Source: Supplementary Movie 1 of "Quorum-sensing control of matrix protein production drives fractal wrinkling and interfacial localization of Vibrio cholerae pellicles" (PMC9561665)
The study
The authors grow Vibrio cholerae as pellicles, which are bacterial communities at a liquid-liquid interface, and test how extracellular matrix proteins and quorum-sensing regulators affect the shape the pellicle takes. Pellicles grow at room temperature (20-21 °C) in 12-well plates, between LB medium (14 mm deep) and a layer of mineral oil.

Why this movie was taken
It tests the role of one matrix protein, RbmA, which was already known to bind mother and daughter cells together and to associate with the matrix polysaccharide. The strain is Rg ΔrbmA: it lacks rbmA and carries vpvC W240R (Rg, "rugose"), a mutation that raises c-di-GMP and matrix production. It is one top view in a circular field, taken with a single lens reflex camera and a 105 mm lens; no fluorescent marker is described, so brightness does not report a specific molecule. The printed clock (hours:minutes) runs from 33:55 to 123:55 h, about 30 min per frame. Scale bar 4 mm.

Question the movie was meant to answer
How does the form of the pellicle change over time when RbmA is absent?

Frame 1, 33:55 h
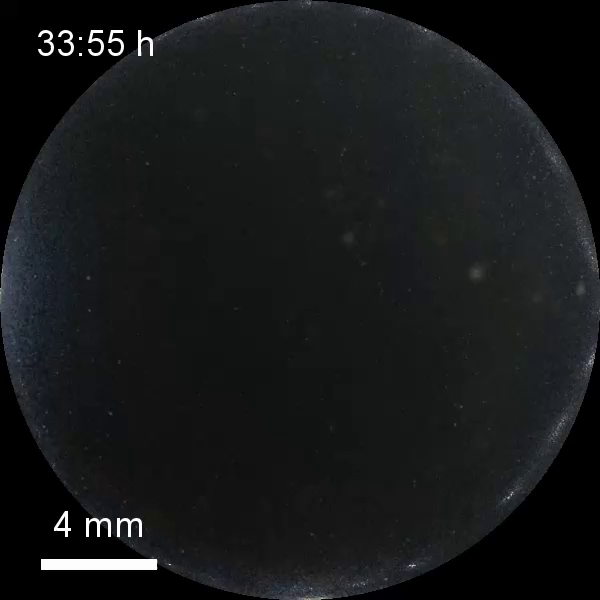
Vibrio cholerae cells are colonising the boundary between LB medium and mineral oil, where they can build a pellicle: a sheet of cells embedded in secreted matrix. In this rugose strain, VpvC W240R raises c-di-GMP, which is known to switch on genes for the polysaccharide VPS and for matrix proteins. From other work, VPS forms the scaffold, RbmA ties cells to each other and to VPS, Bap1 and RbmC help attach the biofilm to surfaces, and Bap1 also contributes to pellicle strength and elasticity. Such a sheet can behave as an elastic film, so growth against confining walls can compress it until it wrinkles. Deleting rbmA tests what form the sheet takes when cells still make abundant matrix but lack this cell-cell linker.

At 33:55 h the community has no visible large-scale form. The interface scatters little light and shows no wrinkles, folds or tears, only sparse specks and a few hazy spots that are probably small aggregates, some out of focus; droplets or debris could look the same. A thin or still patchy cell layer may already be present, since this view cannot resolve single cells. The brighter, grainy margin could mean more cells near the wall, but edge lighting explains it equally well.

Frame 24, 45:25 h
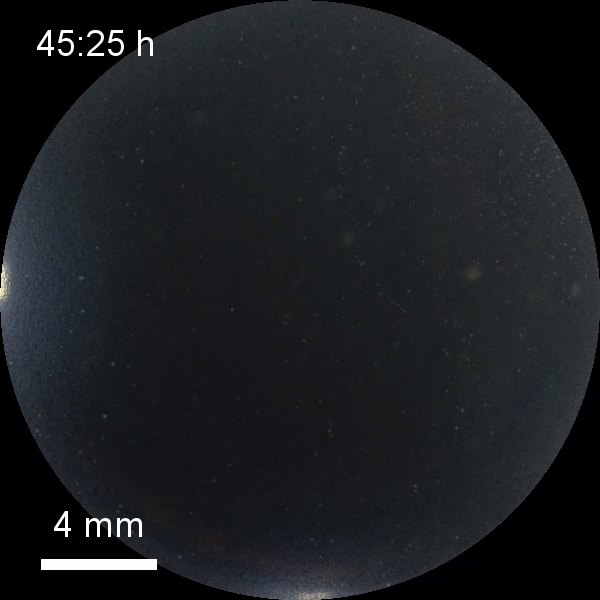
The interfacial layer is probably thickening into a continuous film, as cells divide and secrete matrix, and it begins to grow in area. Over these 11.5 h the interface scatters slightly more light across the well, a slow rise with no abrupt step. Near the wall, the dark-pitted texture gives way to a finer, more even grain, as if gaps between clusters were closing; changing reflection off the interface could contribute to both. More small specks are visible, especially toward one side of the well, and may be microcolonies or aggregates growing large enough to see.

Existing specks keep nearly the same arrangement but spread apart by about 2%, equally in all directions. They barely move before about 39 h, then separate faster, reaching about 0.4-0.5% per hour by 45 h, while the out-of-focus hazy spots stay in place. A still interface would not carry specks apart like this, so they probably ride on a coherent layer that is expanding.

The film shows no wrinkles, folds or tears. It may not yet have built up enough compression to buckle, it may be free to slide at its rim, or without RbmA it may relieve stress by yielding; this interval cannot distinguish them.

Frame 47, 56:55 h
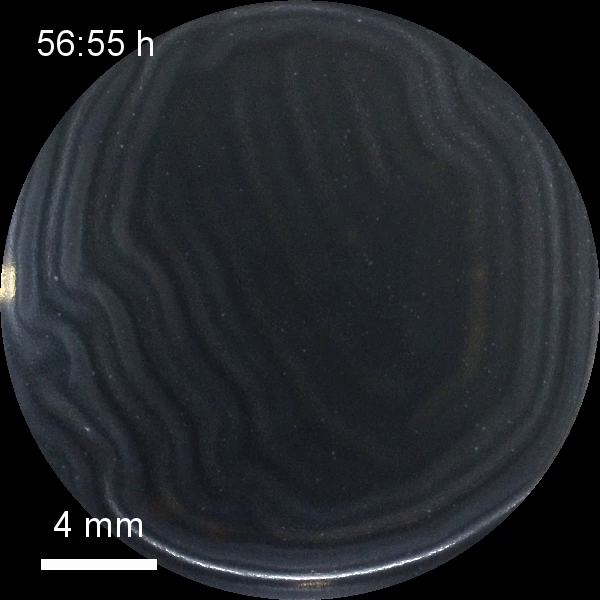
The pellicle has become a continuous elastic sheet and is now buckling under its own growth. Specks carried by it move outward on every side, by about 0.8-1.0 mm away from the centre, while the hazy spots, probably deeper, barely move. Seen from above, the sheet expands by about 12%, speeding up from roughly 0.5% to 1.2% per hour. The film must therefore slide or pile up at its rim as well as press against the wall. The rim itself probably lies just outside this 21 mm view, because 5.5 mL filling a well to 14 mm implies one about 22 mm wide (PMC8157956).

Faint parallel bands appear at 52:25-52:55 h within the sheet, running obliquely across it. Wall-following bands join them by about 53:55 h and become strong wrinkles by 54:55 h, mostly about 1 mm apart. In the RbmA-containing rugose parent, the first wrinkles also take one apparently random direction, but are about 0.6 mm apart (PMC8157956); a thicker or stiffer film would buckle at longer wavelengths.

By 56:55 h the ridges on one side bend into kinks, suggesting that the film is now compressed along them as well. The centre remains more weakly wrinkled.

Of the earlier explanations for smoothness, insufficient compression or easy sliding now looks more likely than yielding: without RbmA, VPS and the remaining matrix proteins probably still make the film cohesive enough to store stress. I see no tears.

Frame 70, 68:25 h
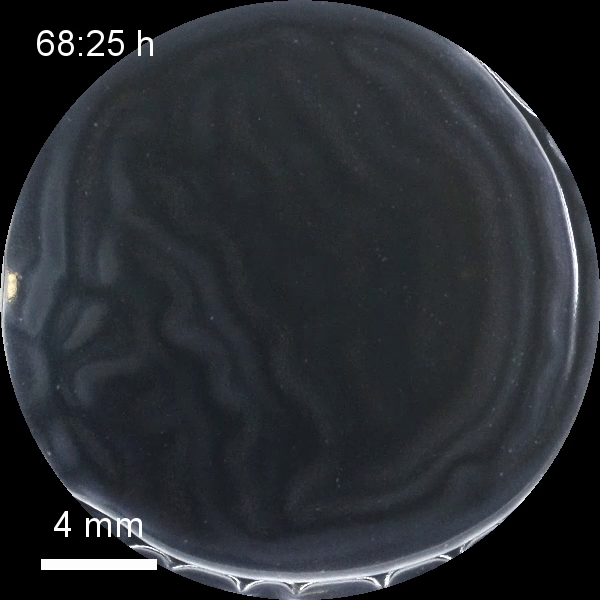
The pellicle first stores more compression, then loses relief on one side, apparently by giving way at its rim there. Through 60:55 h growth keeps adding area: ridges near the wall sharpen into bright folds, and the kinks on one side tighten into loops. On the opposite side, ridges shift outward and merge into the margin, as the film slides past the edge of view. From about 61:55 h the rim next to the loops develops scalloped arcs that become sharper and more numerous, probably film still pinned at some points and bulging or peeling between them. Loops and neighbouring ridges go on deepening until about 66:25 h.

At 66:25-67:55 h the film behind the loops moves outward two to three times faster, at about 0.2-0.3 mm/h. The loops open, and between 66:55 and 67:25 h their contrast falls by more than half, the next ridges inward fading over the following hour. The opposite side keeps its relief. A local slip or detachment at the looped rim therefore best explains the release; sheet-wide yielding or sinking fits less well. The slip runs mainly across the ridges, and the shallow ridges left behind turn wavy, as expected if compression along them remains.

Seen from above, the sheet expands at about 1.2% per hour before, during and after the release, so growth has not visibly faltered. No open tear is visible, and the film has not divided its wrinkles into progressively finer ones.

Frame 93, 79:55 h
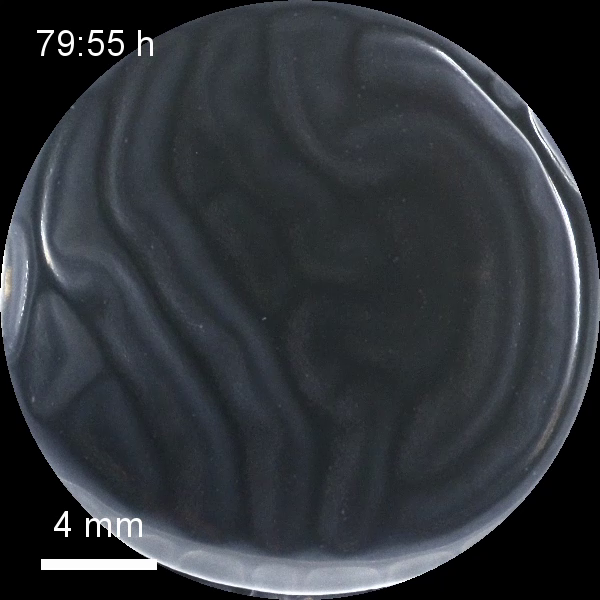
The pellicle partly recovers from its loss of relief and buckles again as a coherent sheet. Between 68:25 and 72:25 h the irregular, wavy undulations straighten into long parallel ridges, as expected if growth rebuilds the compression across the ridges that the rim slip had released. The sheet keeps expanding at close to 1% per hour, so continued cell growth and matrix secretion probably supply that compression. From about 73:55 h the ridges gain relief, and by 79:55 h broad ones bend through the formerly weakly wrinkled centre. A larger step outward on every side between 76:55 and 77:25 h may be a brief slip or an unrecorded pause.

Spacing of the long ridges widens from roughly 1.2-1.4 to 1.5 mm. The sheet itself spreads by about 12% over this interval, so growth carrying existing ridges apart could account for much of the change; thickening or stiffening could add to it. On the side with the sharpest fold, the outer fold shrinks against the wall while the next one inward moves outward and replaces it, so film still slides there. The pinned scallops keep their places while film further in moves outward, and blur into a pale band.

The unbroken expansion and returning ridges weaken wholesale yielding as an explanation for the earlier fading and favour slip at the rim.

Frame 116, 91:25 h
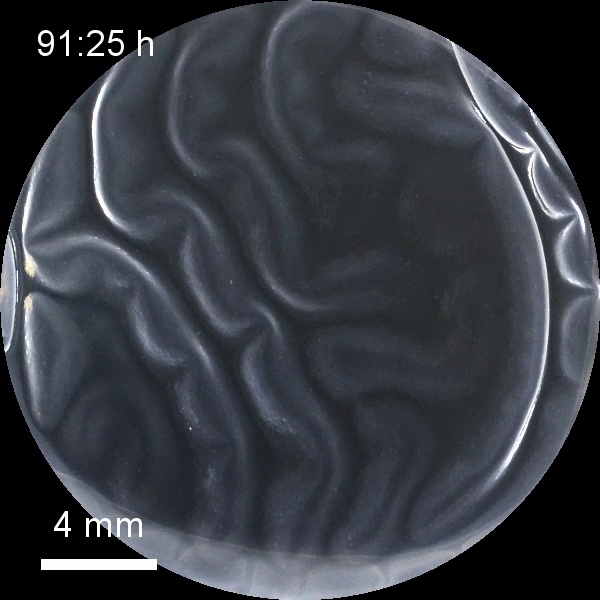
The growing pellicle now concentrates compression into a few sharp folds while its outward slip slows. Specks show the sheet spreading, seen from above, at about 0.7% per hour until about 87 h and then at about half that. Where the film can no longer escape at its rim as fast as it grows, the excess probably goes into folds instead. On the side where folds had been replaced at the wall, the next ridge inward moves about 1 mm toward the wall, fastest before 85:55 h, and steepens into the dominant fold. The older outer fold breaks into scallops with cusps at the wall, probably film held at a few points or crumpled along the rim.

Just inside the new fold, the film flattens, as expected if the fold absorbs compression from its neighbours. Short ridges running roughly perpendicular to it strengthen in the centre, which suggests compression along the fold remains. Across the well, long parallel ridges bend into zigzags, so film there is probably being squeezed in both directions. Ridges there also shift outward, consistent with added area inside the sheet.

The film crowds by kinking and folding at millimetre spacing, without wholesale wrinkle subdivision or a visible tear. It therefore remains cohesive without RbmA, and this time rim slip causes no collapse of relief.

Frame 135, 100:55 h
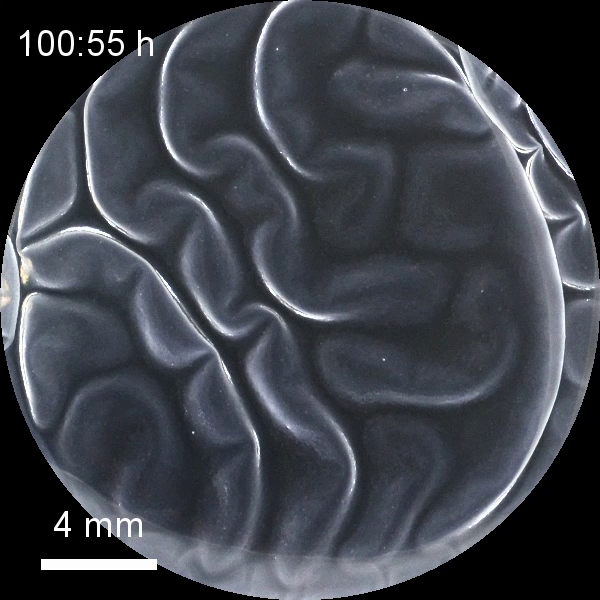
The pellicle is still gaining area, and compression has spread into the film behind the dominant fold. That film had flattened while the fold took up its excess area. It now buckles into rounded lobes and loops: one faint loop edge becomes a continuous curved ridge by about 97:55 h and keeps steepening. A speck on this lobe barely moves while the fold shifts about 0.5 mm toward the wall, so rim slip continues but probably no longer relieves compression inside. The loops suggest squeezing in more than one direction.

Elsewhere the zigzags keep their layout but sharpen into broad domes separated by narrow furrows. Growth therefore seems to deepen existing buckles as a wrinkle-to-fold transition, rather than subdividing them. Long ridges on the opposite side also drift outward by about 0.2-0.3 mm.

Cell division, matrix secretion or matrix swelling could each supply the added area. Without RbmA the film still shows no visible tear or renewed collapse, so its remaining matrix bears sustained compression.

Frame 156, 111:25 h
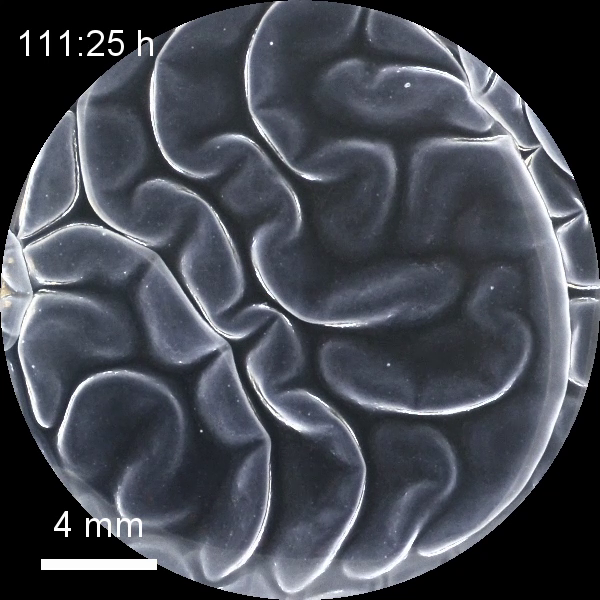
The pellicle is still gaining area, mainly by steepening the buckles it has. Domes round up into pillow-like lobes with bright rims, and furrows between them narrow, as expected when excess film gathers into folds. Faint lobes next to the dominant fold catch up, and one sharpens into a straight crease meeting the fold almost at right angles by about 107:55-109:55 h. This supports squeezing in two directions.

Long ridges that curved smoothly now bend at sharp corners, with short creases running from them. Thin elastic sheets concentrate bending this way when crumpled, so the film without RbmA probably resists in-plane stretch more than bending.

The dominant fold advances only about 0.2 mm, slower than before. Specks show the sheet spreading, seen from above, by only about 1% over the whole interval, and ridges elsewhere shift by about 0.2-0.3 mm, some outward and some toward neighbouring furrows. Slip at the rim has therefore nearly stopped, and most added area probably goes into the relief. Change is gradual, with no visible tear or collapse, and the millimetre-scale layout persists. Whether opposing furrow walls touch or adhere cannot be seen from above.

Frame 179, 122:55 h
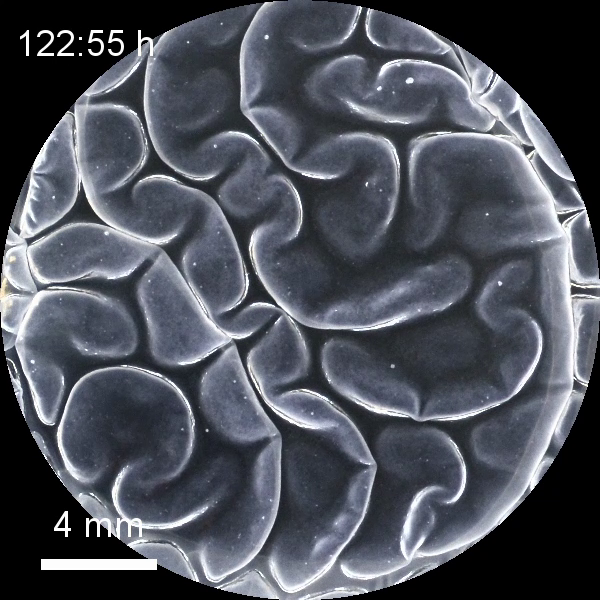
The pellicle is still adding area faster than its rim can release it, and compression along existing folds now kinks them. Rounded ridge bends sharpen progressively into pointed vertices with short creases running back from each. The dominant fold, smooth until now, gains cross-creases and angular bends while barely advancing, which supports earlier signs of compression along it. A faint new dome rises behind it, and a nearby lobe pinches into a narrow, steep fold from about 115:25 h.

Ridges elsewhere move by only about 0.1-0.3 mm, with no common outward direction, and specks show the sheet spreading by about 1% overall. Growth now shows mainly as steeper relief rather than slip at the rim. The film scatters somewhat more light, consistent with thickening, though lighting could contribute.

In one panel against the wall, a row of short wrinkles roughly 0.5 mm apart emerges from about 113:25 h, is distinct by 115:55 h and persists, so finer buckling is possible without RbmA where film is tightly confined. Elsewhere the millimetre-scale layout persists, and the absence of visible tears or collapse shows that the remaining matrix keeps the film cohesive.

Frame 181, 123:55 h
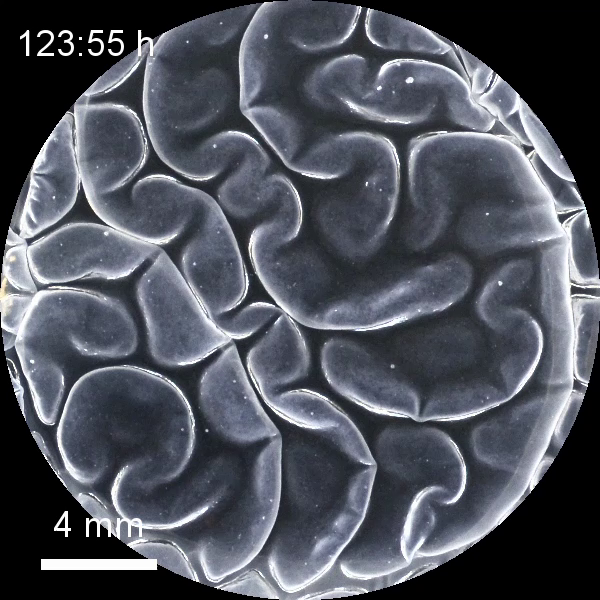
The pellicle holds its folded form over this final hour, with no resolvable change in its domes, furrows or creases. At the slow drift seen earlier, an hour's growth would shift ridges by only a few hundredths of a millimetre, so this does not show that growth has stopped. It does show that the film sustains its folds without sudden slip or collapse.

Over the whole movie, the film without RbmA goes from smooth to millimetre-scale wrinkles, loses relief once on one side, probably through slip at its rim, then buckles again. As its outward spreading dwindles, it folds into domes separated by narrow, sharply creased furrows. VPS and the remaining matrix proteins, probably including Bap1, therefore seem enough to make a cohesive film that stores compression. RbmA may still set its stiffness, thickness, wall attachment or finer wrinkling, but judging that requires the RbmA-containing rugose parent grown under the same conditions.

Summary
*Vibrio cholerae* cells at the LB-oil interface divide and secrete matrix, building a film whose growth is confined by the well wall. Because this rugose film is cohesive, added area becomes compression, which it relieves by buckling or by slipping at its rim. It is smooth at 33:55 h. From about 40 h specks carried in it spread apart evenly, so it is probably already coherent and expanding, at about 1.0-1.2% per hour from 50 to 72 h. Faint oblique wrinkles appear inside the sheet at 52:25-52:55 h, and by 56:55 h wall-following ridges stand about 1 mm apart. Between 66:25 and 68:25 h one side slips outward and its loops and ridges lose relief while the opposite side keeps its own; parallel ridges then re-form and strengthen by 79:55 h. Outward spreading falls to about 0.3% per hour by 91:25 h, as compression gathers into a few sharp folds and other ridges zigzag. From about 100 h spreading is only about 0.1% per hour; lobes round into domes, furrows narrow and bends sharpen into creased vertices. This form persists to 123:55 h without a visible tear.

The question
Without RbmA, the pellicle goes from smooth (33:55 h) to wall-following wrinkles (56:55 h), loses relief once on one side (68:25 h), then develops sharp folds and zigzags (91:25 h) and finally rounded domes separated by narrow, creased furrows (111:25 and 123:55 h). Its millimetre-scale layout mostly deepens; wrinkles do not divide repeatedly into finer ones across the film. The movie answers clearly how form changes in this pellicle, but only partly what RbmA does: buckling does not require it. In published work the RbmA-containing rugose parent first wrinkles at about 26 h with 0.6 mm spacing, then forms a cascade of ever finer wrinkles (PMC8157956). In the companion movie where RbmA is supplied from a plasmid, broad lobes become covered in small, submillimetre protrusions. Both suggest that RbmA favours finer relief, but optics and magnification differ, and firm comparison needs the parent alongside this strain in replicate wells.

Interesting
1. One side slips outward two to three times faster than usual as its loops open, and their contrast more than halves within one 30 min step. Wall attachment may thus limit stored compression (moderate confidence). In one companion movie, rugose film lacking RbmC and Bap1 pulls away and bunches to one side by 37:55 h, before any visible wrinkles, which fits a role for these proteins in anchoring. Side views, tracked beads and strains overproducing Bap1 could test this; rheology would test viscous yielding.

2. Spreading seen from above falls about tenfold while relief keeps rising. Growth may shift from escaping at the rim to deepening folds, because the rim jams or sharp folds absorb excess film more easily (moderate confidence). Measuring true surface area by side view or confocal microscopy would show whether area growth itself slows.

3. Late ridges develop pointed vertices with short creases, as in crumpled elastic sheets, and one wall-side panel forms wrinkles about 0.5 mm apart from about 113:25 h. Perhaps the film becomes harder to stretch than to bend, or creases deform permanently; local confinement or thinner film could set the finer spacing (low confidence, one panel). Map thickness and modulus, then cut the film free and see whether creases relax.

